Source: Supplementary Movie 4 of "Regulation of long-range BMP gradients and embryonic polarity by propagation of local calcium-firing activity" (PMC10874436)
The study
The authors ask how distant parts of a chick embryo communicate when the site of the primitive streak (where gastrulation begins) is set. They use tissue excision, drugs, gene misexpression, live imaging of calcium and computer models. Much of the work concerns the marginal zone, a ring of extraembryonic tissue around the central disc.

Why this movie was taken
Other movies used a dye loaded throughout the embryo. Here a DNA vector for the calcium reporter GCaMP6 (GCaMP6s in the methods; brighter when calcium rises) was electroporated into the anterior marginal zone of an early-primitive-streak-stage embryo. Labelling is mosaic, so individual cells and their outlines can be viewed at high resolution; unlabelled cells are dark. No drug treatment is mentioned. Single greyscale fluorescence panel, live confocal imaging. The printed clock is mm:ss, from 00:00 to 25:00; about 251 distinct frames implies roughly 6 s between images. No scale bar in the frames shown.

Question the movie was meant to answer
How do calcium signal and cell shape behave over time in individual marginal zone cells, and how are labelled cells arranged relative to one another?

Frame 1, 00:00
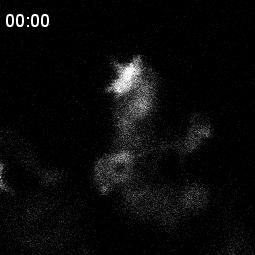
The marginal zone is a ring of extraembryonic tissue around the chick's central disc: an epithelial upper layer with looser, yolk-rich cells beneath. It is where the embryo normally decides the position of the primitive streak. Here the streak has already begun to form at the opposite, posterior side, and the anterior cells being filmed are far from it. In many tissues, cells raise cytosolic calcium by releasing it from the ER or admitting it through membrane channels, and can pass the signal on through gap junctions or secreted ATP. Calcium can also drive actomyosin contraction, so signal and shape may change together. Mosaic GCaMP6 lets both be followed cell by cell.

At the start, the labelled cells are mostly dim, consistent with low resting calcium. One is far brighter, compact and angular, with pointed corners that suggest short protrusions or attachments to unlabelled neighbours. It may be in a calcium rise, but a single frame cannot exclude a larger plasmid dose; a fall in signal would separate the two. A dimmer cell below has a dark centre, probably a nucleus or yolk inclusion that excludes the reporter. Faint signal extends between some labelled cells, either thin processes or out-of-focus cell bodies.

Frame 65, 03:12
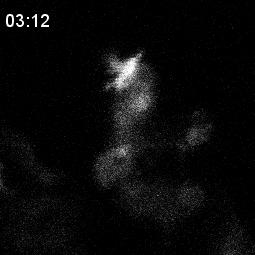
The labelled cells in clear view fire no calcium spike in these three minutes, but the brightest one slowly changes shape. A dim cell cut off by the edge of the view does brighten about twofold between about 01:50 and 02:15 and has begun to fade by 03:12; its outline largely stays put, so a calcium transient is likely. The brightest cell stays bright throughout. Calcium transients in many tissues fade within tens of seconds, so heavy reporter expression or sustained high calcium now seems likelier than a brief spike caught at the start.

That cell's bright body narrows into a spindle with a sharper outer tip, while a dimmer lobe spreads from its side. The gradual pace fits actin-driven protrusion and cortical remodelling, with no calcium change seen to trigger it. Its paler neighbour holds steady. The lower cell keeps its dark centre in the same place, as expected for a nucleus or yolk inclusion that excludes the reporter.

A thin strand persistently links this cell to the one at its side, favouring fine processes over out-of-focus cell bodies, though whether they carry signals is unknown.

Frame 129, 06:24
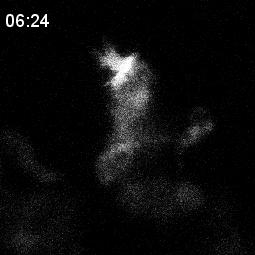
The brightest cell is remodelling its outline: it builds up the side lobe while drawing in its opposite tip. The lobe brightens and extends over about three minutes, ending in faint points, and the sharp outer tip shortens and blunts. This exchange suggests actin-driven protrusion on one side and actomyosin retraction on the other, though a tilt through the focal plane could contribute.

GCaMP6 signal in the lobe climbs gradually, with no clear spike and recovery. Cytoplasm flowing into the lobe could explain this, but the main body does not dim in exchange, so a slow calcium rise or better focus also remains possible.

The small cell off to the side stretches from a rounded shape into a spindle. The faint strand between it and the lower cell recurs along the same path, strengthening the case for a real process, and a second, fainter strand descends from it. Neither carries a visible travelling calcium signal.

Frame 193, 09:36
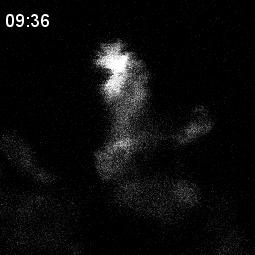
The brightest cell is now extending two arms at once, so the earlier picture of one end growing while the other retracts describes only a passing phase. Its lower end, which finished in fine points, lengthens along the paler neighbour and swells into a blunt lobe, mostly after the first minute. The upper lobe also fills out and its spiky edge rounds off. Steady growth over minutes fits actin-driven protrusion better than blebs, which in other cells usually expand and retract faster. The dark notch between the arms persists, and the cell may be wrapping around an unlabelled neighbour.

GCaMP6 signal spreads with the arms, and the cell's total signal rises by about two fifths without a flash. Cytoplasm merely moving from body to arms within the plane would not add signal, so either calcium is rising slowly through the cell or more of the cell is entering the focal plane. The near-saturated body hides part of any change.

The paler neighbour's local bright patch weakens without a clear spike. Both strands persist; the descending one becomes slightly fainter but can still be followed from the side cell toward the rounded one. Far to the other side, a faint out-of-focus cell brightens in patches for about a minute near 06:30, perhaps a small local calcium event.

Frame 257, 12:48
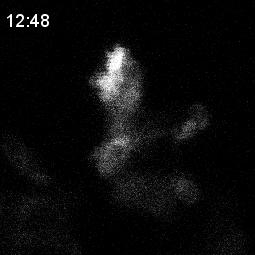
The brightest cell reverses one of its two arms. Its upper lobe draws back, mostly between about 10:30 and 11:45, leaving a narrow spindle, while the lower lobe broadens sideways and ends with a pointed tip. Actomyosin retraction above and actin-driven protrusion below would fit, as though the cell were exploring its surroundings rather than moving steadily one way. The notch disappears as its upper side withdraws, not because the arms meet around something, so my suggestion that the cell was wrapping around an unlabelled neighbour is weakened.

The cell's slow brightening peaks near 10:06, then about a third of its total GCaMP6 signal is lost by 11:45, with a partial recovery around 12:30. The fall coincides with the retraction and has no flash. Cytoplasm shifting within the plane would not remove that much signal while the saturated region also shrinks, so a slow calcium fall or part of the cell leaving the focal plane is more likely; the movie cannot separate these.

The other labelled cells stay dim and largely keep their arrangement. The faint strand between the lower and side cells persists, with no calcium signal seen travelling along it.

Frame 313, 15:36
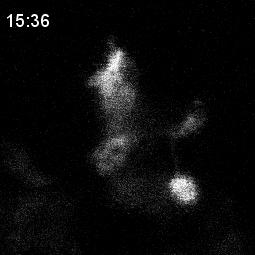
A small rounded cell that had sat dim beside the lower cells now undergoes the first convincing calcium rise of a cell lying fully in view. It stays near baseline until about 14:50, reaches half its rise near 15:18 and is several-fold brighter by 15:36, with no decline yet. It keeps its place and nearly its size while the cells around it do not rise with it, so a focus shift is unlikely. GCaMP6s reports rises within seconds, so a build-up approaching a minute probably reflects continuing ER release or calcium entry.

The descending strand, faintly present all along, brightens about twofold along most of its length within seconds of the rounded cell, and well beyond the glare around that cell. The strand therefore probably holds cytoplasm of the rounded cell, or of a bridge continuous with it, and shares its calcium rise. No direction of travel can be resolved. The side cell at its other end brightens only by about a quarter, gradually and from slightly earlier, so no transient has been passed on yet.

The formerly brightest cell dims slightly further while a faint process extends from its upper tip, showing that shape can change without a calcium spike.

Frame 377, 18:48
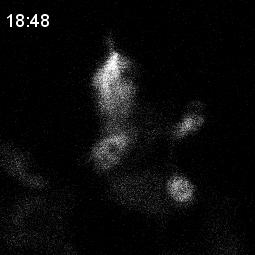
The spindle-shaped side cell now has its own calcium transient, about two minutes after its rounded neighbour's began. It stays low until 16:39, passes half its rise at 17:15, is brightest around 17:45 and is near its starting level by 18:48. The rounded cell stays high for over two minutes, begins to fall near 17:54 and has lost a little over half of its rise by 18:48. Pumps returning calcium to the ER or out of the cell probably bring both down.

Both strands brighten with the side cell along their whole length, within a few seconds of its body, and dim as it recovers. The lateral strand is therefore probably the side cell's process. The descending one had already brightened with the rounded cell and now brightens further with the side cell, as expected of a continuous bridge or of overlapping processes from both cells. The sequence suits a signal passing from the rounded cell through this contact, but a shared trigger or chance remains possible, and no wave is resolved along the strand. The lower cell, at the other strand's end, shows no matching rise, so any relay is selective.

The upper cell draws in its side point and lengthens its thin upper process while its body dims to a low near 18:06, so this process grows without a calcium spike.

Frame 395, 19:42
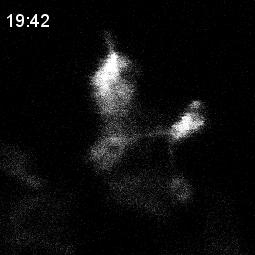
The spindle-shaped side cell starts a second calcium transient about two minutes after the first peaked, so it can fire repeatedly. It turns upward from about 19:00, passes half its rise near 19:30, and is near saturation by 19:42 with no decline yet. Its outline barely changes, so calcium is probably rising in place, through renewed ER release or entry.

The rounded cell, meanwhile, finishes its recovery to near baseline and shows no new rise beforehand. This weakens my suggestion that it relays a signal to the side cell: it may have helped trigger the first transient, but this one needs another trigger or an intrinsic oscillation. Both strands reappear with the side cell's rise. The descending one is now brighter near the side cell and fades toward the rounded cell, which fits its far part belonging to the now quiet rounded cell. Neither the rounded cell nor the lower cell brightens in response so far.

The upper cell brightens as well, starting slightly before the side cell. Its body's total signal has at least doubled since about 18:06, and its thin upper process brightens too, while the lower cell and the paler region beneath change little. A slow calcium rise through the cell is now likelier than cytoplasm gathering or better focus. No strand is seen between it and the side cell, so the near coincidence may be chance or a shared trigger.

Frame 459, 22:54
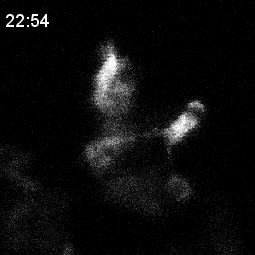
The spindle-shaped side cell holds its second calcium rise for about three minutes, far longer than its first transient. It is strongest near 20:12–20:30 and then declines slowly, having lost only about a quarter of its rise by 22:42. Continued ER release or calcium entry is probably almost balancing the pumps. Its body shortens little, so no strong contraction accompanies the high calcium. The dark patch behind its outer tip, present since the start, stands out against the bright body, as expected of a large inclusion or vacuole that excludes the reporter.

Both strands stay visible, the descending one mainly near the side cell, yet neither the rounded nor the lower cell shows a clear calcium rise. Even prolonged high calcium in the side cell is therefore not enough to trigger them here; the rounded cell could still be refractory.

The upper cell's total signal peaks near 20:36, roughly three times its low of two and a half minutes before, then falls steadily. Its thin upper process brightens and dims with the body, while nearby cells do not. This favours a slow calcium rise and fall through the whole cell over redistributed cytoplasm. From about 21:15, as the signal falls, that process shortens and broadens, suggesting retraction.

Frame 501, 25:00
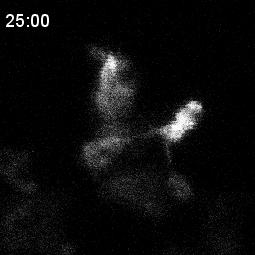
The side cell renews its calcium rise before the last one has cleared. From the partial decline at 22:54, GCaMP6 signal climbs again by 23:15, is strongest around 23:36–24:18, and remains high at 25:00 with only slight dimming. The long plateau was therefore not just pumps slowly winning: a further burst of ER release or calcium entry probably came on top of it. The gap near the outer tip partly fills as the cell brightens, so reporter-filled cytoplasm may be moving across it. The cell body again shows no strong shortening.

Both strands brighten with it, the descending one mostly in the part nearest the side cell, yet the rounded and lower cells stay near baseline. Contact alone evidently does not ensure a shared response, and the rounded cell's continued silence makes a brief refractory period a less satisfying explanation.

The upper cell keeps dimming from its lower part toward the tip and loses about half of its remaining signal. Redistribution within the plane would not remove that much, so falling calcium, perhaps with some of the cell leaving focus, is likelier. Its blunt upper process withdraws almost completely while a broad, faint lobe spreads sideways from its base, so the cell replaces one protrusion with another, again without a calcium spike.

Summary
Marginal zone cells in this movie mostly keep calcium low, then raise it individually for minutes, while their shape changes show no consistent link to those rises. Such rises usually come from ER release or membrane entry, with pumps restoring baseline. Until about 14:50 no cell fully in view fires a clear transient, though one cell at the edge brightens briefly near 02:15. The upper cell meanwhile extends and withdraws arms, probably through actin-driven protrusion and actomyosin retraction. The rounded cell rises from 14:50, stays high for over two minutes and is near baseline by about 19:40. The side cell peaks at 17:45, recovers, fires again from about 19:06 and is renewed at 23:15, remaining high at 25:00. The strand between these two cells brightens first with the rounded cell, then with the side cell. The lower cell never clearly responds. The upper cell swells in brightness twice, peaking near 10:06 and 20:36; the second, about threefold and shared by its thin process, is probably a slow calcium rise.

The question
The movie answers this partly. Calcium behaviour is clear in two cells: the rounded cell has one transient (15:36 against 19:42), and the side cell fires repeatedly (17:45, 19:42, 25:00). Shape is dynamic in the upper cell (00:00, 06:24, 15:36, 25:00). Its arms spread during the first swell and retract as it fades, but a thin process also grows while the cell dims, and the firing cells barely change shape, so no consistent link between calcium and contraction appears. Labelled cells are separated, with gaps that may hold unlabelled cells, and two thin strands that last the whole movie span some of them. One strand shares the rounded cell's calcium rise before the side cell fires, which suits signalling along it. Transmission is not shown: no travelling front is resolved, and later side-cell rises drew no response. Few cells are labelled, and there is no membrane marker.

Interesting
1. The descending strand reports calcium from both cells it reaches. It could be a continuous bridge or overlapping processes, and may permit signalling beyond adjacent neighbours. In cultured neurons and astrocytes, thin nanotubes can pass calcium signals (PMC3469499); zebrafish epiblast cells are joined by long bridges left by division, but those contain little free cytoplasm (PMC3102083), unlike this reporter-filled strand. I am confident that the strand is real and brightens, but unsure that it transmits. Membrane labels with z-stacks, faster imaging and laser cutting of the strand would test this.

2. The side cell moves from a roughly one-minute transient to a plateau lasting minutes with a renewed rise. In the study's dye-loaded embryo of the same stage, many isolated flashes last only about 5–15 seconds. These long rises may reflect another cell type or firing mode, calcium buffering by the reporter, or light stress. The pattern is clear, but comes from few cells. Lower light, more cells, and ER-release or gap-junction blockers would separate these explanations.

3. The upper cell grows a thin process while its signal falls (14:40–17:40), while the side cell holds high calcium without strong shortening. Protrusion here may not need global calcium transients. My confidence is moderate, because saturation could hide small changes and its first slow swell accompanied arm growth. A ratiometric sensor with an actin or myosin reporter, plus calcium chelation, would test it.

